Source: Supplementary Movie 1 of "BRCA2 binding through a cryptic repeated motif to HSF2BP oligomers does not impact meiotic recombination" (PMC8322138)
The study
The authors examine how HSF2BP binds BRCA2, a protein needed for homologous recombination, and test what this binding does in cells and in mouse meiosis, partly by deleting the Brca2 exons that encode the binding region.

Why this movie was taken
It is the reference with unmodified Brca2 (Brca2+/+) in a set of three; the other two movies use cells lacking Brca2 exon 12 or exons 12-14. Living mouse embryonic stem cells carry GFP knocked into both copies of Hsf2bp, so HSF2BP-GFP is made at native levels. The single greyscale channel is GFP fluorescence, excited at 488 nm with HiLo illumination and recorded on an EMCCD camera for single-particle tracking of the protein in the nucleus. No damaging treatment is mentioned for this movie. There are 200 frames, about 52 ms apart (19.2 Hz), about 10 s in all. No clock or scale bar is visible in the frames checked; the original pixels were 100 nm, but the file may have been cropped or rescaled.

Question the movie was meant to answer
How does HSF2BP-GFP move in the nucleus when Brca2 is intact?

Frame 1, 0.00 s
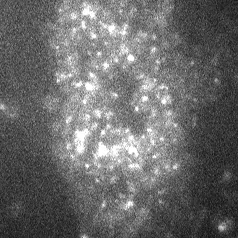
HSF2BP-GFP in this living embryonic stem cell is spread unevenly, with compact spots standing above a diffuse haze in what is probably the nucleus. HSF2BP is best known from meiotic cells, but these stem cells also make it, here at native levels. It binds a BRCA2 region encoded around exons 12-14. BRCA2 delivers RAD51 to single-stranded DNA so that broken DNA can be repaired by homologous recombination. Earlier tracking work found that BRCA2 moves through the nucleus in slow, multi-molecule complexes that pause intermittently. If HSF2BP travels with BRCA2, its spots should show similarly restricted mobility, and this intact-Brca2 cell sets the reference for the exon deletions.

Many discrete spots are already present without any reported damaging treatment. A small, freely diffusing protein would smear over a roughly 50 ms frame, so the sharp spots suggest slow or bound complexes, probably with several GFP copies each, while the haze may combine faster molecules and out-of-focus ones. The larger bright patches could be crowded complexes or local accumulations; repair foci cannot be assumed without a damage or RAD51 marker. HSF2BP is sparse in an irregular central zone, possibly a nucleolus. One frame cannot tell which spots are moving.

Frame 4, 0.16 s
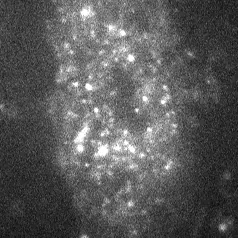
HSF2BP-GFP already behaves as at least two populations. Some complexes hold nearly the same position over about 0.16 s, including bright spots bordering the HSF2BP-poor zone. Freely diffusing protein would not stay in place this long, so these are probably bound to chromatin or another nuclear structure, or confined as large assemblies, as expected if HSF2BP shares BRCA2's slow motion. BRCA2 itself is not visible here.

Other HSF2BP complexes are more mobile: several fainter spots fade, while one on the opposite side of the poor zone sharpens from a blur, probably by moving through the focal plane. The large patch near the nuclear edge progressively resolves into an elongated streak and a separate round spot, which suggests several complexes rearranging independently rather than one rigid body; a true split cannot be shown.

The haze dims, but the HSF2BP-poor zone falls almost as much and signal beside the cell falls by a third to nearly as much. Most of this early drop is therefore a fading general background, and only a small part can be HSF2BP-GFP bleaching. The poor zone persists, consistent with a compartment that excludes HSF2BP.

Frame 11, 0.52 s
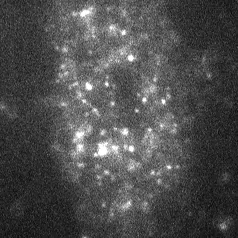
Part of the HSF2BP-GFP pool stays confined while its neighbours turn over. Several bright complexes around the HSF2BP-poor zone keep nearly the same positions for another 0.36 s, so the slow population is more than a momentary pause. A fainter one at the zone's edge dims, then returns at the same site. It was probably wobbling in depth while tethered, although a second complex binding there would look the same.

Other HSF2BP complexes are mobile on the scale of a few frames. Two small spots appear late on the opposite side of the zone. Nearby, a once-compact spot fades and is replaced by a short smear, as if a complex moved during the exposure, though neighbours in a row could also explain it.

The elongated patch near the nuclear edge becomes shorter and more diffuse. Its round neighbour merges with it, then looks distinct again, so the earlier separation was a fluctuation, not a progressive resolution. These are probably crowded complexes jostling locally. BRCA2 binding could explain the confinement, but this needs the deletion cells as a test.

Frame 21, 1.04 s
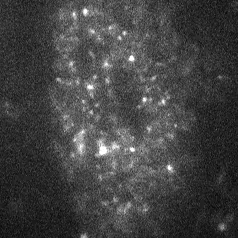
Much of the persistent HSF2BP-GFP pool has now stayed put for about a second, while smaller complexes come and go around it. Bright complexes bordering the HSF2BP-poor zone, and the largest accumulation beyond it, move no more than a fraction of their own width, so they are probably tethered to chromatin or held in large assemblies.

Mobile complexes pass close to these anchors. Beside one bright complex, a fainter neighbour is present by 0.78 s, looks briefly joined to it at 0.88 s, then dims almost in place. A beaded row toward the nuclear edge forms and breaks up over the same period. These may be short pauses between faster moves, as known for BRCA2, but neighbours overlapping by chance or drifting in depth would look alike. Another complex sharpens out of haze at the poor zone's border, while a once-bright one blurs away, so turnover runs both ways.

The haze dims further, consistent with bleaching.

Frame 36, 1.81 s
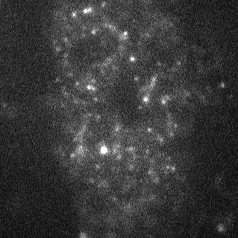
The confined HSF2BP-GFP pool has now held for almost two seconds, while complexes around it flicker. The largest accumulation and the bright complexes at the HSF2BP-poor zone barely shift, but the accumulation loses its side extensions and becomes a compact, round core. It probably has a stable centre with loosely associated, mobile neighbours.

One complex at the zone's border brightens by 1.14 s, stays nearly in place until 1.60 s, then almost disappears. This could be a binding pause of about half a second. However, the same site was occupied at 0.16 and 0.47 s, so one tethered complex moving in depth, or repeated binding there, fits as well. The anchor beside the accumulation falls to about a third of its brightness between 1.29 and 1.55 s, then partly recovers in place by 1.76 s; wobble in depth or exchange explains this better than bleaching.

Diffuse signal at the poor zone's edge sharpens into a short linear array by 1.66 s, perhaps complexes along a chromatin boundary or one moving during exposure. A second rounded, HSF2BP-poor region, partly rimmed by HSF2BP, is now clearer, possibly another nucleolus revealed as overlying signal fades.

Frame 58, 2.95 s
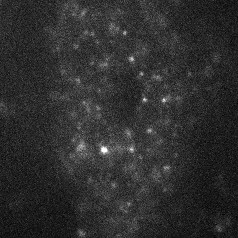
Confined HSF2BP-GFP complexes are now outlasting most of their neighbours. The largest accumulation and several complexes at or near the central HSF2BP-poor zone hold position for another 1.1 s, despite some dimming, as expected for assemblies anchored to slow-moving chromatin or another nuclear structure.

Confinement is not permanent, though. A pair across the zone stays nearly in place until 2.59 s, appears as one bright spot at 2.64–2.69 s, is faint at 2.74 s, then disappears. The two complexes may have released, drifted out of focus or bleached in turn.

The linear array at the zone's border broadens by 2.02 s and breaks into scattered spots by 2.38 s. A smear gathers at the same place by 2.64 s and gives way to separate spots by 2.90 s, so this is probably a neighbourhood where loosely associated complexes keep meeting, rather than a fixed fibre. Beside one anchored complex, a companion smears and separates, leaving the anchor as a compact spot.

The second HSF2BP-poor region loses its outline and complexes appear across it, so my nucleolus suggestion now looks doubtful; the central zone persists. Haze continues dimming, probably through bleaching.

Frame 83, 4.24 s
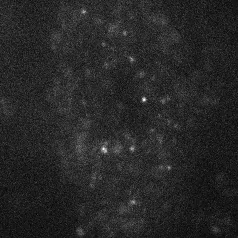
The HSF2BP-GFP anchor sites remain in place, but the amount of signal at them is changing. The largest accumulation barely shifts while its core shrinks and dims, most clearly between 4.04 and 4.24 s. Just before this it gains a side extension, which leaves only a faint companion. A neighbouring anchor at the edge of the HSF2BP-poor zone stays bright, so uniform bleaching alone does not explain the drop; partial loss of complexes, drift in depth or chance bleaching of a few GFPs could.

Mobile complexes keep visiting the same neighbourhood. Between the accumulation and the next anchor, haze condenses into a compact spot at 4.04 s, then blurs again by 4.24 s, probably a brief pause. That next anchor weakens at 3.16 s but returns at its site by 3.36 s, favouring wobble in depth or rebinding over bleaching. Across the zone, a diffuse cluster forms by 3.36 s and largely disperses by 3.62 s.

The fading haze makes the central zone's border less distinct.

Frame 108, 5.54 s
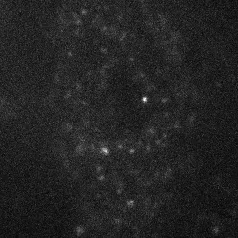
HSF2BP-GFP keeps returning to the same few sites while complexes elsewhere come and go quickly, so confinement seems to belong to the site as much as to a single particle. The bright anchor at the edge of the HSF2BP-poor zone stays put, sharp and undimmed for another 1.3 s. The largest accumulation also holds its place, lengthening and gaining a side lobe by 4.87 s, then contracting by 5.33 s, but it never regains the signal lost by 4.24 s and drops by about another quarter. Its members are therefore being lost, bleached or moved out of focus at a site that stays fixed; the steady anchor makes a general focus shift unlikely.

The site between the accumulation and the next anchor is compact at 4.45 and 4.66 s, blurs, then sharpens again by 5.54 s. Repeated rebinding, or one tethered complex moving in depth, now looks likelier than the single brief pause I proposed.

Other complexes are briefer: one below the accumulation is bright at 4.87 s and gone an exposure later, too short to call a binding pause, and two more appear nearby at 5.54 s.

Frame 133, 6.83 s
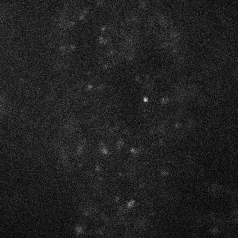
HSF2BP-GFP still occupies a fixed set of sites, but the anchor at the edge of the HSF2BP-poor zone now loses signal. It moves only a fraction of its width, yet drops by about a third between 6.21 and 6.26 s and stays near that level to 6.83 s. So sudden a step fits release or bleaching of part of a small cluster, or a shift in depth, better than gradual bleaching of very many GFP copies. The largest accumulation stretches at 5.75 s and fades by about a third over the interval without leaving its place.

Its neighbours follow different timings. A site on the outer side condenses at 5.95 s and is diffuse again by 6.21 s, probably a short pause. On the other side, a compact complex fades by 5.95 s, a smear appears beside its position at 6.21 s, and a sharp spot is back by 6.42 s. This fits one loosely tethered complex or the arrival of another. The persistent site farther below weakens, then brightens at 6.83 s, so bleaching alone cannot explain its dimming.

The beaded complexes along the poor zone's lower border have mostly dispersed, and the fading haze leaves that border indistinct.

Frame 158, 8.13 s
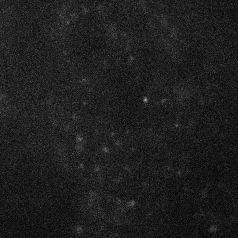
HSF2BP-GFP's confined sites are still in place, but several now carry much less signal. The largest accumulation falls to less than half its 6.83 s level by 7.04 s. A compact spot is visible there again at 7.25 s and at 8.13 s, so some complexes remain or return, but the earlier brightness does not come back. About 2.8 µm away, if the 100 nm pixels were kept, a longer-lived complex follows another schedule: sharp and bright from 7.04 to 7.45 s, it falls by half by 7.71 s and flickers faintly to 8.13 s. Part of it may have released, moved out of focus or bleached; the different timing makes a shared focus shift unlikely.

The anchor at the HSF2BP-poor zone takes a further step down near 6.9 s, to about half its 6 s brightness. It dips again near 7.8 s and rebounds in place by 7.92 s, so that dip was not irreversible bleaching. The complex beside it splits into two spots at 7.71–7.92 s, then weakens.

The site farther below stretches and contracts without leaving, perhaps several complexes around one attachment. It lies near the lower edge of the HSF2BP-rich area, so a cytoplasmic organelle is also possible. Small new spots at 8.13 s show that mobile complexes are still arriving.

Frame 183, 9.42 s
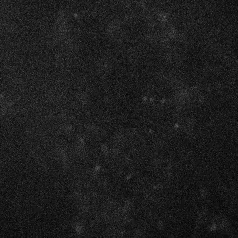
The most stable HSF2BP-GFP anchor, at the edge of the HSF2BP-poor zone, now loosens. It is a single sharp spot at 8.13 s, elongates from 8.23 s, has companions beside it by 8.54 s and a broad lobe at 8.80–9.01 s, then falls to two faint neighbouring spots at 9.42 s. The anchor I had treated as one compact complex may therefore be a small cluster, or a site that others visit. Its total signal keeps falling, to about a third of its 6 s level, by release, movement in depth or bleaching. The nearby complex farther from the zone stays put, so the bound pool persists.

In the lower group, one complex stays compact until 8.59 s, then blurs to haze, while its neighbour nearly vanishes at 8.59–8.64 s and is back in place by 8.75 s. A third, between them, is seen on and off from 8.18 to 8.49 s, then from 8.64 to 9.16 s near one position, and is gone by 9.21 s, probably short stops or one complex wobbling in depth. Below them another complex becomes steady by about 8.9 s and is still in place at 9.42 s, so new confinement can still begin.

HSF2BP thus mixes long confinement with brief stops, much as reported for BRCA2; whether BRCA2 causes this needs the exon-deletion cells.

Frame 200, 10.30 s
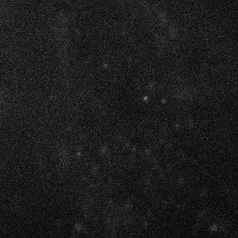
The HSF2BP-GFP anchor at the edge of the HSF2BP-poor zone recovers from its dip at 9.42 s, so that dip was not lasting release or bleaching. It regains only its level of the previous second, about a third of what it carried near 6 s, so the slower loss stands. One of the two faint spots brightens by 9.58 s and is compact at 9.83 s. It weakens at 9.99 s while a smear appears beside it, then is sharp again in place by 10.14 s. Depth wobble or exchange of complexes at a stable site fits these dips better. Its neighbour farther from the zone stays near its position, although it briefly elongates.

In the lower group, one complex holds still until 9.83 s and has largely faded by 10.14 s. Another nearby signal shifts about a spot-width or two and partly returns, perhaps one loosely tethered complex or several in succession. Three small spots seen together at 10.14 s are already faint at 10.30 s, suggesting brief stops.

With Brca2 intact, HSF2BP therefore combines persistent confined sites with short-lived visits. BRCA2-bound complexes could explain this, but the deletion cells must test it.

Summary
HSF2BP binds BRCA2, which loads RAD51 during homologous recombination. In this stem cell, HSF2BP-GFP forms compact complexes above a haze that probably combines faster and out-of-focus protein. From 0 to about 1 s the haze falls sharply, by general background fading and probably GFP bleaching, and a confined population stands out. Several sites stay almost in place for seconds. The site at the edge of the HSF2BP-poor zone and its outer neighbour are still recognisable at 10.30 s, and the largest accumulation remains until then as a weak, diffuse patch. Around them, other complexes appear, hold position for a few tenths of a second to about a second and fade, as at 8.64–9.16 s beside the accumulation. Signal at each fixed site changes on its own schedule: the accumulation loses a third near 4.2 s and most of the rest by 7.04 s, while the edge site stays bright to 6.21 s, then steps down to about a third. Short dips that recover, as at 9.42 s, ride on these losses. Binding to chromatin or another nuclear structure, with local wobble, exchange and bleaching, would explain this. The HSF2BP-poor zone persists but becomes indistinct.

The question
Largely, for this cell. With Brca2 intact, HSF2BP-GFP shows strongly confined complexes alongside short-lived, more mobile ones. The edge site scatters by only about 50 nm per axis from 3 to 8 s and its neighbour by nearly 60 nm over a similar time (if the 100 nm pixels were kept). Their displacement over half a second gives an apparent diffusion of about 0.004–0.005 µm²/s, localisation error included, within the 0.001–0.01 µm²/s range called immobile for BRCA2 in these cells (PMC8324294). These are hand-picked sites, so population fractions and fast-pool rates are not given. In the companion movies, one cell each, sites held for 40 frames or more are nearly absent (one and none, against 23 here with the same detection). With noise added here to bring spot contrast close to theirs, four remained. This is consistent with confinement depending on the BRCA2 region, but expression, contrast and cell number limit it, and BRCA2 itself is invisible.

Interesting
First, the edge site keeps its brightness from about 2 to 6.2 s while the haze falls about threefold. Fixed molecules under the same light should bleach too, so the site may be gaining unbleached HSF2BP or moving into better focus; many GFP copies alone would not keep it bright. Its abrupt one-third drop at 6.26 s suggests few separable units. BRCA2 peptides staple HSF2BP dimers together (PMC11297322), so a whole subcomplex might leave at once. Confidence is low to moderate. Photobleaching-step counting, FRAP and three-dimensional tracking would test this.

Second, several long-lived sites border the central HSF2BP-poor zone, which may be a nucleolus. They could be attached to surrounding chromatin, or sit there by chance. Confidence is low. A nucleolar marker, a DNA stain and comparison with randomised positions across many cells would test it.

Third, averaging late frames shows thread-like, slowly shifting structures outside the HSF2BP-rich region, and similar threads appear in both deletion cells. They look like mitochondria, so autofluorescence is likelier than HSF2BP. Confidence is moderate. A mitochondrial dye and untagged cells imaged identically would distinguish these.

